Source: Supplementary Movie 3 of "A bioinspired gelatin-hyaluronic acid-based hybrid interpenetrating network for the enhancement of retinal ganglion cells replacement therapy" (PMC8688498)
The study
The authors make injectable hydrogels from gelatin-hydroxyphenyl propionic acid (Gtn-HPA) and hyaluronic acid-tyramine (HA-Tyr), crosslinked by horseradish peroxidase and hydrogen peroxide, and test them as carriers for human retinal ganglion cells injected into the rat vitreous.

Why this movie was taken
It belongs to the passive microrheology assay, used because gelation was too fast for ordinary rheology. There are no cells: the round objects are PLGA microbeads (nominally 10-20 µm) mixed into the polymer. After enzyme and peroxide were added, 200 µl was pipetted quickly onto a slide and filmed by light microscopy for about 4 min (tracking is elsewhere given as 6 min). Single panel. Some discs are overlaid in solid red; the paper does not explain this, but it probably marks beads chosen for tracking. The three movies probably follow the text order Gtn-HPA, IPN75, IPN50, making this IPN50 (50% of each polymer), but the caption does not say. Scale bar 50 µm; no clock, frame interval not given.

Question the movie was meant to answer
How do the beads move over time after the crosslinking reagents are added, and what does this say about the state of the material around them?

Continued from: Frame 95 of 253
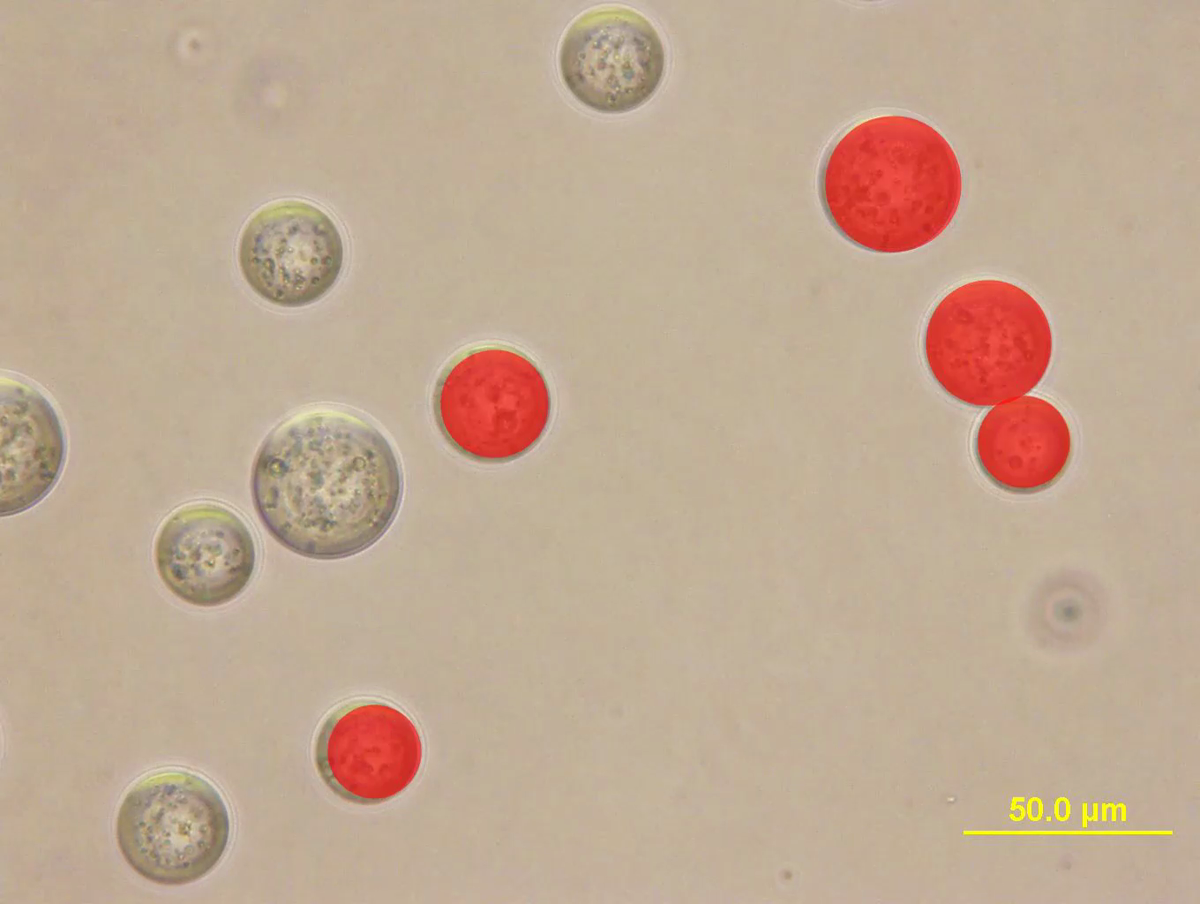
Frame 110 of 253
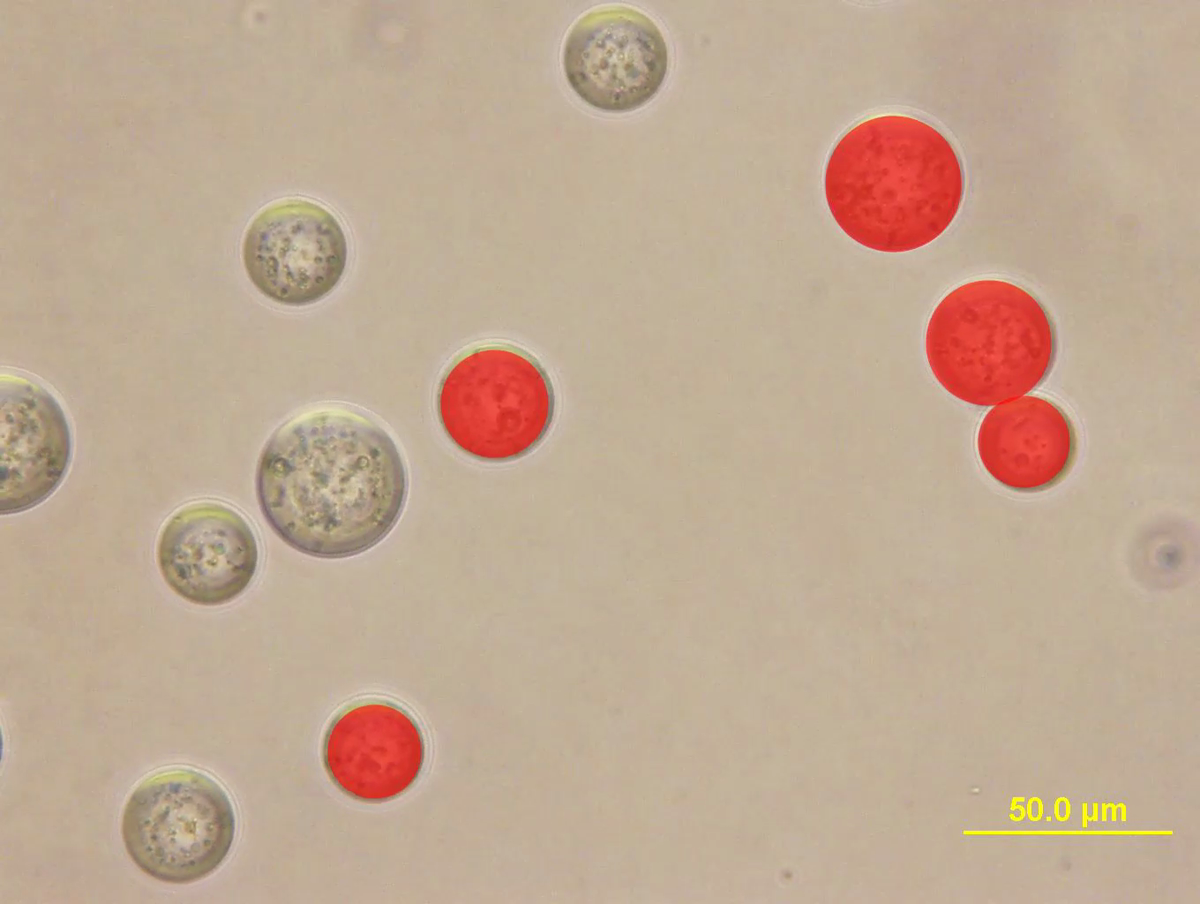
The mixture around the suspended beads is still liquid, so the near-arrest I reported at frame 95 was a pause in flow rather than gelation. The faint ringed bead moves about 27 µm overall, in two sudden throws of roughly 14 µm each, and it smears during the first, as expected of fast motion. The blurred bodies at the upper left follow the same course, covering about 17 and 32 µm.

Between the throws, all three slip partly backward but mostly sideways, by roughly 8-15 µm, slowing before the next one. An elastic network would tend to retrace its path, and these bodies do not return to where they were, so changing flow fits better, although some weak elasticity is possible. Repeated disturbance of the drop or slide probably drives this.

The focused beads shift together about 1 µm, while the small focused speck travels about 6 µm. That shared shift could be slide movement or drag; the speck's excess suggests liquid also moves near them, favouring glass contact over gelation. The markers no longer follow: they stay fixed from frame 95 while the outlines beneath them shift, so only the outlines now report on these beads.

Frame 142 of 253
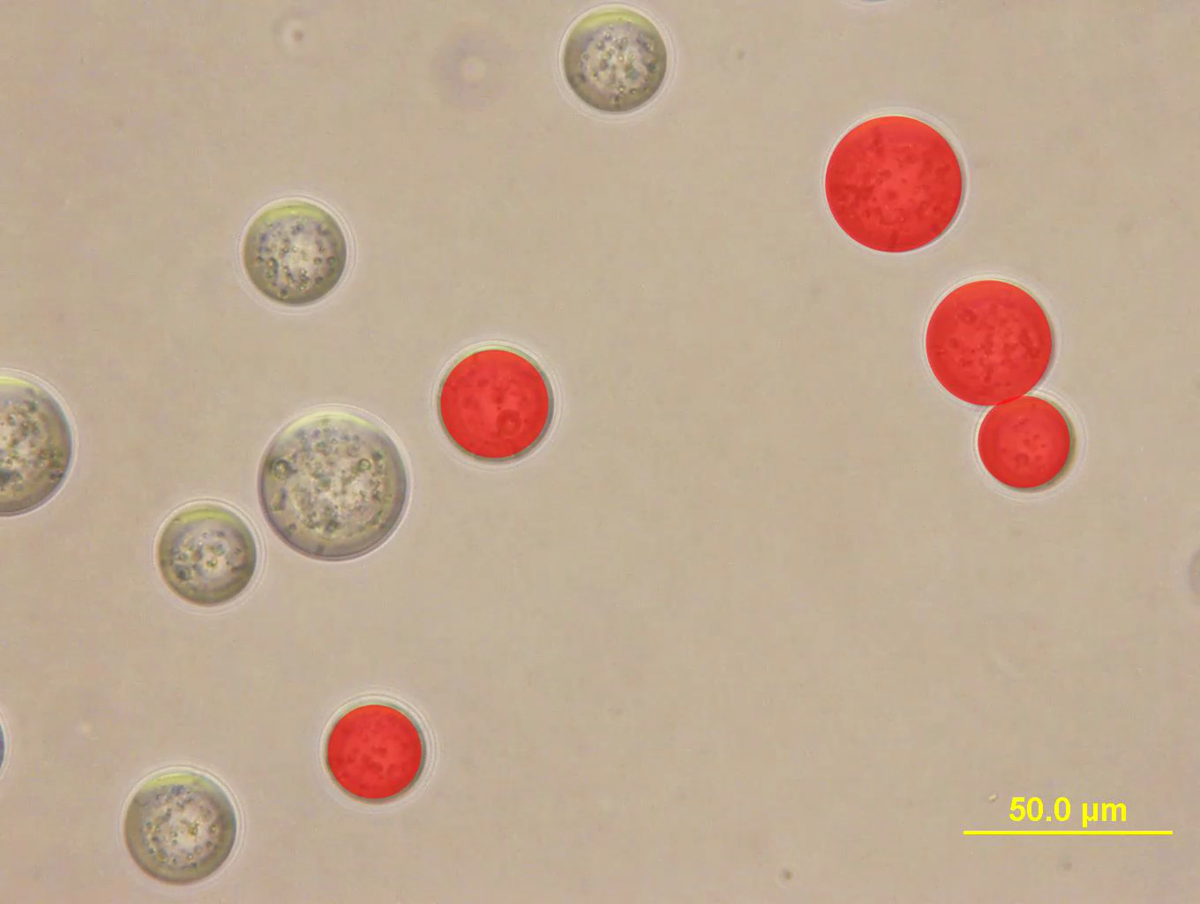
The mixture flowed early in this interval, then nearly stopped, and now answers a disturbance by returning toward its starting place, the best evidence yet for a network forming. The broader blurred body at the upper left advances about 22 µm and the smaller one about 11 µm, nearly all before frame 126. The ringed bead also slows as it reaches the field edge.

From frame 126 these upper-left bodies make almost no net advance. Between frames 132 and 134 they are thrown back together, the broader one by about 8 µm and the smaller by about 4 µm. By frame 142 both have regained roughly two-thirds of that along nearly the same line, slowing as they go. Earlier throws were not undone in this way. Such a decelerating return could be elastic recoil of a soft gel after a jolt, with the larger excursion farther from the glass. A displaced liquid drop pulling back into shape would look similar.

The small focused speck moves about 4-5 µm and also stops, so the quiet reaches near the glass. The pause at frame 95 ended in renewed flow, so gelation is probable rather than shown. The focused beads shift about 1 µm or less.

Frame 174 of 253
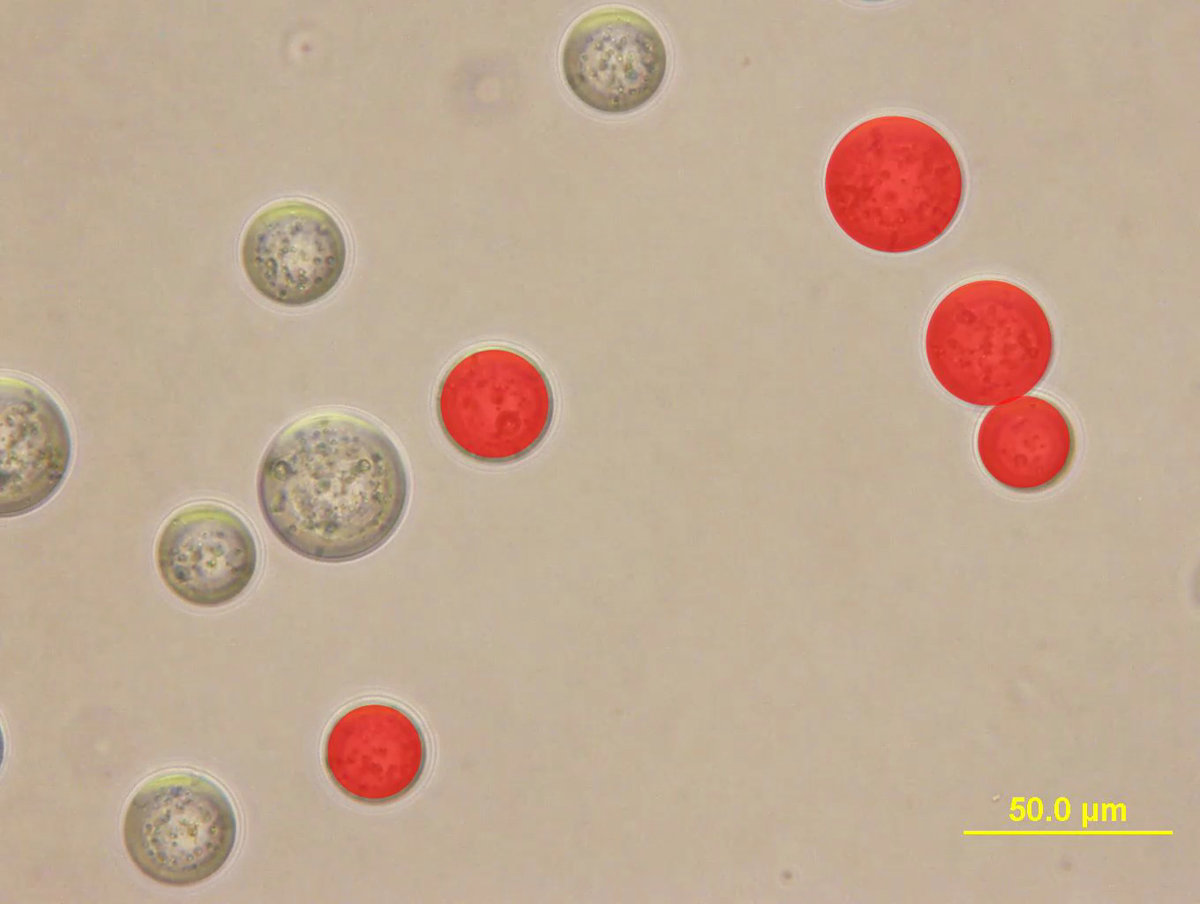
The bodies above the focused beads first complete their return from the backward throw, then resume a slow creep, so the material shows some memory of position but is not fully arrested. By about frame 147 the broader blurred body at the upper left and its smaller neighbour both lie within about 0.6 µm of where they were before the throw. Over the whole interval they move about 6 and 3.5 µm; after the return the broader body creeps at only about 0.1-0.15 µm per frame without turning back.

So complete a return, in two bodies that were thrown by different amounts, strengthens the elastic-recoil reading and the probable gelation at frame 142. It does not prove it, since a liquid drop recovering its shape could carry them back along the same path. The continuing creep then fits a weak gel that slowly deforms, or a thickened liquid under fading flow.

The broader body's centre brightens, and a faint broad shadow becomes slightly clearer at the lower left, so slow sinking may contribute, some of it appearing as sideways drift under oblique light. The focused beads shift about 0.3 µm or less, still consistent with glass contact or local gelation.

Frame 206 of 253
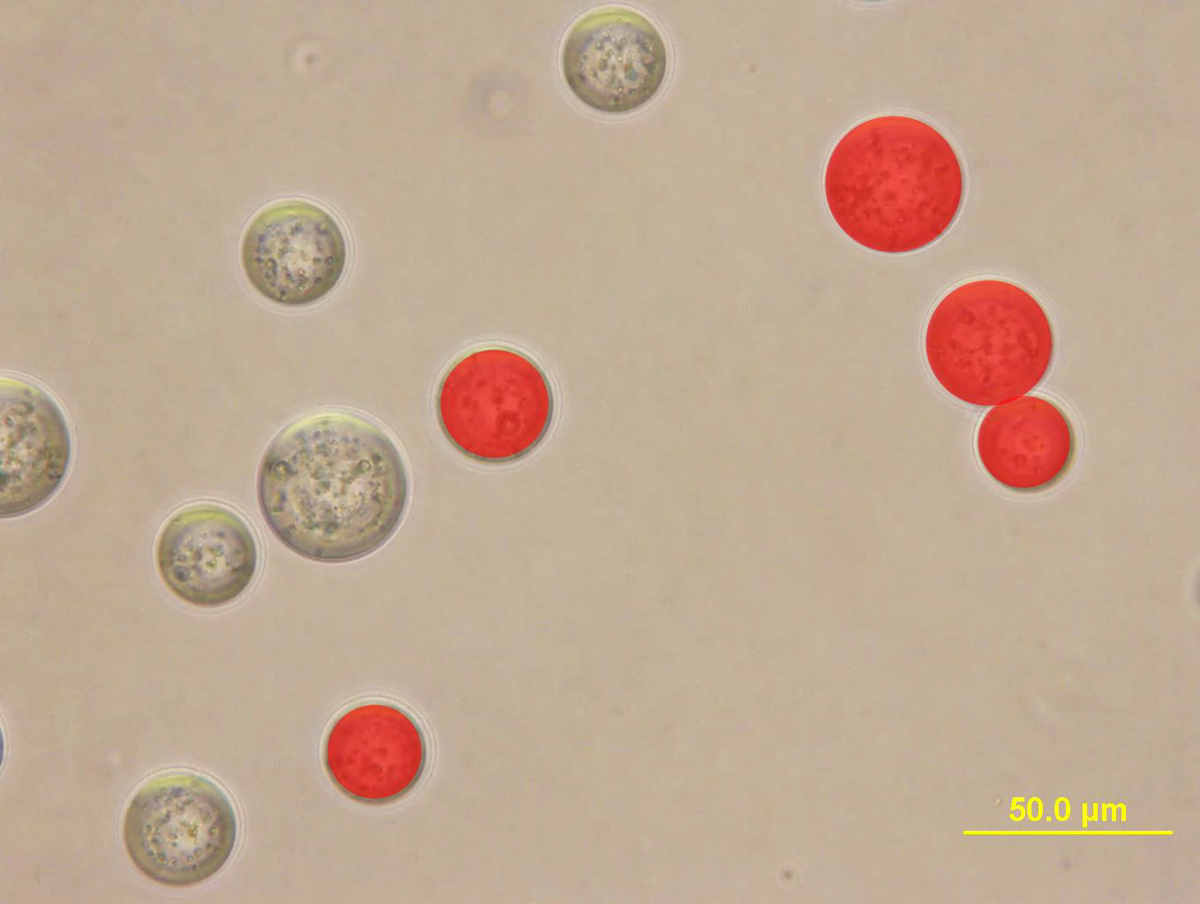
The mixture still deforms above the focused beads, in a slow, one-way creep that shows no sign of stopping, so full arrest is not yet visible. Between frames 174 and 206 the broader blurred body at the upper left moves about 4.5-5 µm and its smaller neighbour about 3.5 µm on nearly the same heading, fairly evenly and without recoil. A nearby small speck shifts about 2.5 µm the same way. At roughly 0.15 µm per frame, the broader body is no slower than in the late creep before frame 174.

This fits a viscous liquid under weak residual flow. It also fits a soft network anchored to the glass and slowly deforming, perhaps through evaporation, because the displacement is small.

The focused beads shift less than about 0.3 µm, and the unmarked ones show no clear rotation of their inner texture. Beads resting loosely on glass might roll under shear, so they are probably stuck to the glass or held by local gel, though shear there may simply be too weak.

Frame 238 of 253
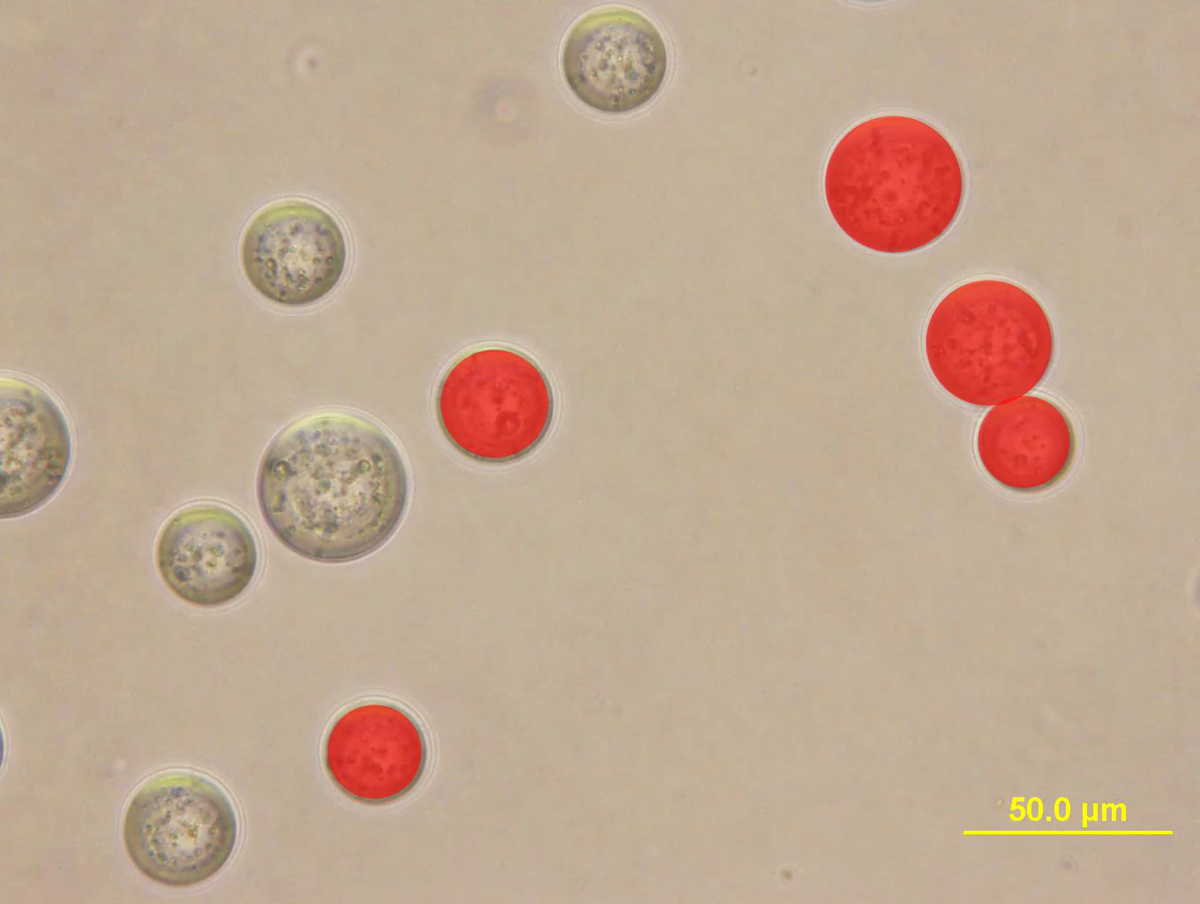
The mixture above the focused beads still deforms, but at roughly half its previous pace, so it is nearer arrest without reaching it. Between frames 206 and 238 the broader blurred body at the upper left moves about 2.5 µm and its smaller neighbour about 1 µm, on the same heading and without recoil. Phenol coupling could be stiffening the material, but fading flow or uneven frame timing would also slow them. Their unequal travel still fits weak shear between heights.

All five marked beads now lie near the focal plane, and their outlines shift less than about 0.3 µm. If the frames span four minutes evenly, this is about 30 seconds, long enough for a free bead this size in water to diffuse roughly a micrometre. These beads are therefore probably restrained by very viscous polymer, local gel or adhesion to the glass. Their stillness alone would overstate gelation of the whole drop.

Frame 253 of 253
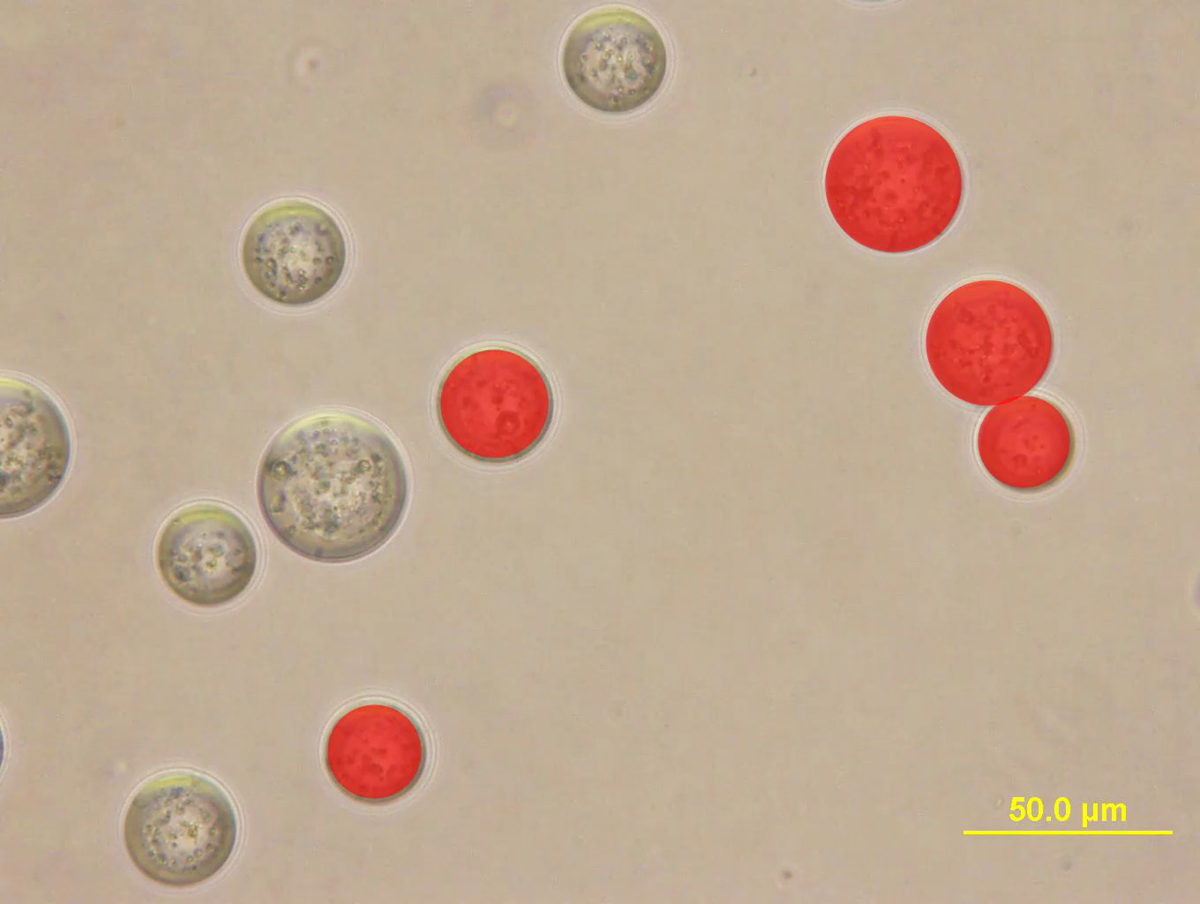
The material around the suspended beads is now almost at rest, its closest approach to arrest so far, though the movie ends without proving gelation. The broader blurred body and its smaller neighbour shift by no more than about 1 µm, too little in these blurred outlines to tell a full stop from the slow creep before frame 238. The focused beads keep their positions and inner texture, with no visible rotation.

Over the whole movie, beads above the focal plane went from being carried tens of micrometres, and some sinking into focus, to barely moving. Phenol coupling that thickens the polymer into a soft gel would probably produce this change, and the persistent defocus of the suspended bodies fits a medium that now resists sinking. Fading flow in a very viscous liquid remains possible. The marked beads are weaker evidence, because contact with the glass could have stopped them before the bulk set.

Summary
Peroxidase and hydrogen peroxide couple phenol groups on gelatin and hyaluronic acid into a network, probably IPN50 here. PLGA beads report whether the surrounding material yields. Times assume even frames across about 4 min, though recording was probably uneven.

In the first 65 s (frames 1-68), suspended beads drifted tens of micrometres and one sank into focus by frame 51, so the mixture there was still liquid. Just after frame 68 the flow abruptly reversed, carrying the ringed bead back about 14 µm in three frames.

Sudden shared shifts followed near frames 82, 97, 108 and 120, in differing directions, so the drop or slide was probably being disturbed. The bodies did not return to their earlier places after the largest of these. The ringed bead's halo also shrank, so it too probably moved toward focus.

After about 120 s (frame 126) the suspended bodies slowed. A last throw near frame 133 moved the two upper-left bodies back about 8 and 4 µm; both returned to within about 0.6 µm by frame 147, then crept, reaching near-rest by frame 253. Thickening or gelation probably contributed, but fading flow and an undisturbed drop remain possible.

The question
The movie answers this partly. Suspended beads moved far and in changing directions (frames 1-120), recovered from the last throw (133-147), then crept and moved no more than about 1 µm between frames 238 and 253. The material therefore yielded freely for about two minutes, then much less. The recovery is the nearest thing to elastic recoil here, so a soft gel is probable, but a liquid drop regaining its shape could do the same. No further throw tests the later state.

The marked beads cannot decide when the bulk set. Their markers stop updating at frame 95, so only outlines count afterward, and those change little from frame 126 to 253. The two upper-left bodies shift by about 17 and 34 µm between frames 110 and 253. Glass contact, local gel or very viscous polymer could hold the marked beads. Random motion of freely suspended beads was not resolved, so the final state stays uncertain.

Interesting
1. Flow lasted about two minutes although gelation is described as too fast for ordinary rheology. Enzyme or peroxide may be unevenly mixed, leaving liquid regions (moderately sure of flow, unsure of cause). In Supplementary Movie 1 a defocused body holds within about 1 µm from frame 120 to the end, so lasting stillness above the glass can be seen in this assay. Small controlled taps at set times, with tracer beads imaged at several depths, would show when displaced beads begin to return.

2. The smaller bead of the overlapping pair probably rolled down its partner, helped by flow. Their final centre spacing, about 26 µm, matches two touching spheres on one surface. This weakens the pair as evidence of shear. I am fairly confident; side-view or confocal imaging would test it, and a washout would show whether the beads adhere.

3. A bead sank before the material arrested. Cells in a slow-setting carrier might likewise settle and become unevenly distributed, although they are less dense than solid PLGA, so this is speculative. Labelled retinal ganglion cells could be mapped by depth after gelation, with the sample held still or slowly rotated.

